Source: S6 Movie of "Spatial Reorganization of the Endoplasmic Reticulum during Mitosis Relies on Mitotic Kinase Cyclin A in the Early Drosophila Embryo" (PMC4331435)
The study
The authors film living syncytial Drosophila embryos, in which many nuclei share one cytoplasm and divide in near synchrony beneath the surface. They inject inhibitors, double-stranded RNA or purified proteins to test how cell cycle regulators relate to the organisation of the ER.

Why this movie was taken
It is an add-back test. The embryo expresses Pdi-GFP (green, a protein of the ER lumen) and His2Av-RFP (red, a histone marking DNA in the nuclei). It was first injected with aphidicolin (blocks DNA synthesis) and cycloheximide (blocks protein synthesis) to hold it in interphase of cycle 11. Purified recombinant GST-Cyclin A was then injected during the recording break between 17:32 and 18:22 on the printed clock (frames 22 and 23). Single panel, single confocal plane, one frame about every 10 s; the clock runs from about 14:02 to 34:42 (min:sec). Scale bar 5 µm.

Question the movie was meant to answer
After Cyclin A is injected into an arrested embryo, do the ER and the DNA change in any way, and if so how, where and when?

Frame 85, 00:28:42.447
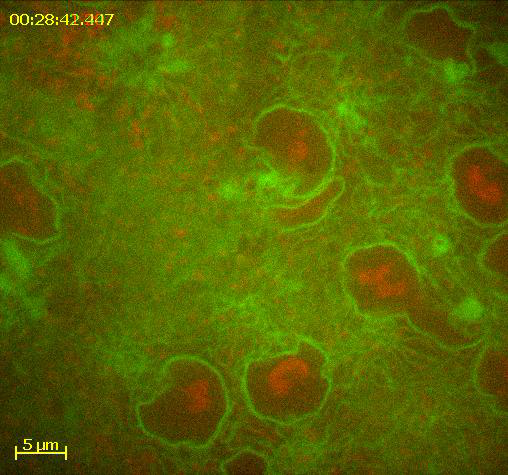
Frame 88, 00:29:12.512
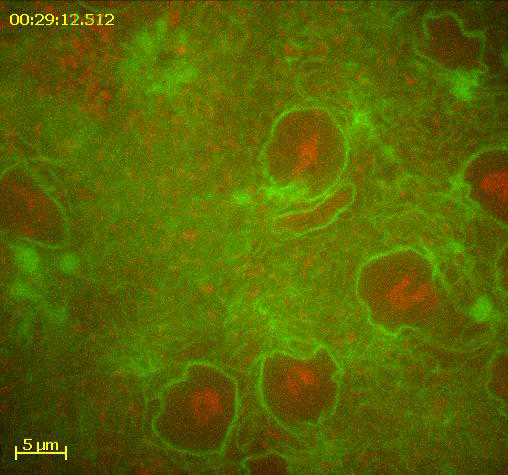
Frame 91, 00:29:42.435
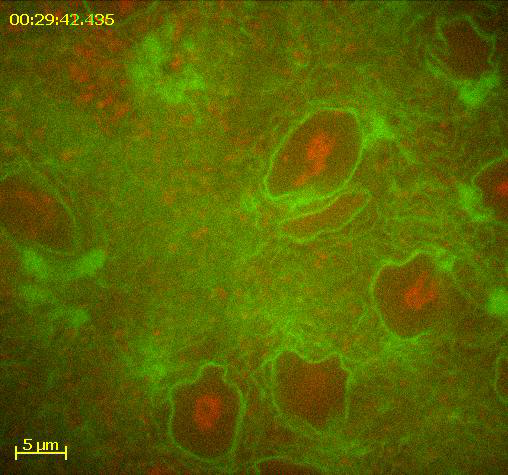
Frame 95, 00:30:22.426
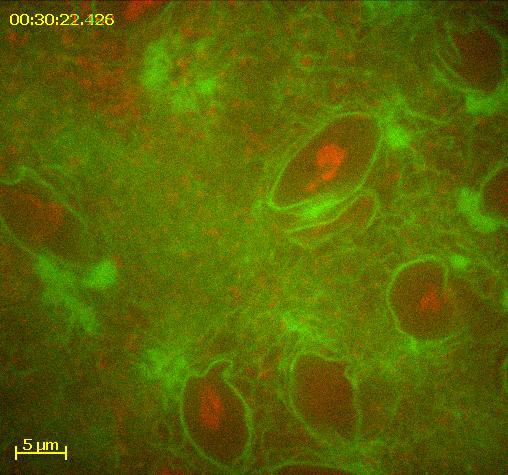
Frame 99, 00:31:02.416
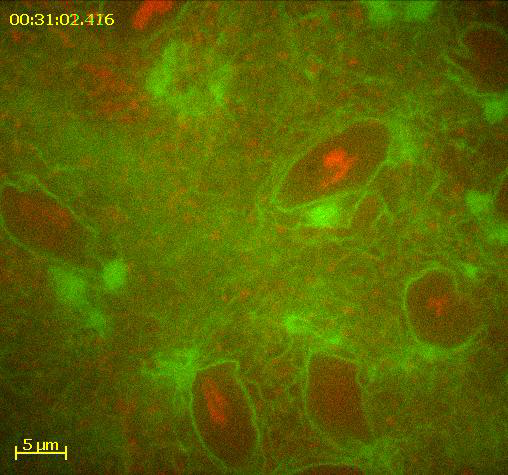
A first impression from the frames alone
Compact ER bodies keep splitting and seem to outnumber the nuclei, with up to three around one nucleus. Seen: Pdi-GFP bodies appear to divide one after another: foci below the left-edge nucleus part (about 29:42), the right-edge mass divides (31:02), the top ring breaks up (about 32:00) and the column beside the upper nucleus becomes two bodies (33:02). By the end, the upper nucleus is flanked by two bodies at one end and a third mass below, and bodies in the section appear more numerous than nuclei. Established: centrosomes can keep duplicating in fly embryos whose replication is blocked. Inference: arrested nuclei may have entered this mitosis with extra or disengaged centrosomes, giving multipolar, unaligned arrays. This is an alternative to missing Cyclin B or unreplicated DNA as the reason no plate forms. Out-of-plane nuclei could account for some of the excess.

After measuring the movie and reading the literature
Extra ER bodies fit two poles per nucleus
In one fly embryo pushed out of arrest by Cyclin A, compact bodies of endoplasmic reticulum outnumber the nuclei about two to one, as two spindle poles per nucleus would, and only one of four reported 'divisions' (at the image edge) is a pair that moves steadily apart.

The decisive test, a centrosome marker in depth, is not available in this movie, and my automatic split search is weak: it recovers 4 of 10 synthetic splits (4 of 20 in a first version). The following rests on one embryo in one plane.

After Cyclin A injection the ER gathers into bright compact bodies. They are not display artefacts. The reader asked whether they keep dividing and exceed what the nuclei should carry.

A bipolar spindle has two poles, so bodies should outnumber nuclei. At frame 103 there are 18 bodies for about 8-9 nuclei, roughly 2.1 each; at frame 121 the ratio is 1.3 to 2.6 depending on threshold. The same detector gives 2.2 in the normal S1 movie and about 3.3 in the APC/C-blocked S4 movie. There is no excess, though ER background and depth differ between embryos.

Of four named divisions, one is a pair that spreads: the right-edge pair, from 2.5 to 5 µm, at the image border. The left pair widens briefly and then closes. The pair beside the upper nucleus appears suddenly at 4.6 µm and does not spread further. The top ring breaks into lobes. The automatic search finds 2 spreading pairs in 792 body-frames here, against 3 in 3774 in S4 and 1 in 2556 in S1. That leans towards the reader, but two events decide nothing.

The 'three bodies around one nucleus' belong at least partly to two nuclei: the lower mass lies on a flattened second nucleus with its own envelope and histone signal. The doublet at the other end is real and unexplained; the nucleus section stays stable as it appears.

I favour ordinary poles of crowded nuclei seen in one section (about 60%). Extra centrosomes stay possible (about 17%), because centrioles divide again in other interphase-arrested fly embryos (PMC7327525). Which body holds a centrosome, and which nucleus owns it, is untested.

The paper neither counts nor discusses the bodies in the passages read. Fig 8B shows this nucleus only to its fusiform stage. S5B Fig shows compact bodies and unaligned chromosomes with Cyclin B and without aphidicolin, so extra centrosomes from aphidicolin are not needed for either feature.

Verdict: bodies confirmed; excess not supported; splitting supported in 1 of 4 named events; cause undecidable here.

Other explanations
(a) Extra or disengaged centrosomes made in the arrest. For: centrioles divide again in interphase-arrested, cyclin-depleted fly embryos (PMC7327525); one spreading pair; doublets at one end of two nuclei (upper, left); nominally higher spreading rate. Against: no excess in count; left pair closes; upper pair does not move apart; upper nucleus is fusiform with compact DNA at frames 92-104. About 17%.
(b) The two normal centrosomes of a nucleus on the same side, separating late: fits the left nucleus (two bodies at one end, none seen at the other) and perhaps the right edge. No marker. About 13%.
(c) Remodelling or break-up of ER arrays without centrosome change. For: the top ring; ER at poles rises and is lost in the APC/C arrest. About 10%.
Display artefact rejected for the bodies.

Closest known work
Nearest opened: PMC7327525 (passages): fly embryos held in interphase by cyclin A/B/B3 RNAi, centrioles divide again. Same organism and idea; differs in arrest method, uses a centriole marker, no ER and no Cyclin A add-back. What would be left as new is only an ER readout of extra poles after forced mitosis, which this movie does not establish. Also opened (passages): PMC10911390 (gnu mutants, centrosomes multiply without nuclear division; no ER count); PMC6932760 (ER at spindle poles and its microtubule dependence; Binucleine 2 gives free centrosomes); PMC10690056 (Rab1 loss gives over-accumulated ER at poles and failed mitosis). Search openings only: PMC9671068, PMC6713755, PMC4554919. McCleland and O'Farrell 2008 is known only through PMC7327525; the aphidicolin paper by Raff and Glover was not found in the index.

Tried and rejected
Automatic split search: first version found 0 here and recovered 4 of 20 synthetic splits; a multi-setting version returned no output (cause not shown); the retuned one found 2 here and recovered 4 of 10. Too insensitive to support an absence claim. Dark-area nucleus segmentation failed late in the movie (0-3 nuclei), so late nuclei were counted by eye. My first ratio (at most 1.5) used the pre-mitotic nucleus count and is withdrawn in favour of same-time ratios. Whole-nucleus refocusing as the cause of the upper doublet is not supported by the stable section area.

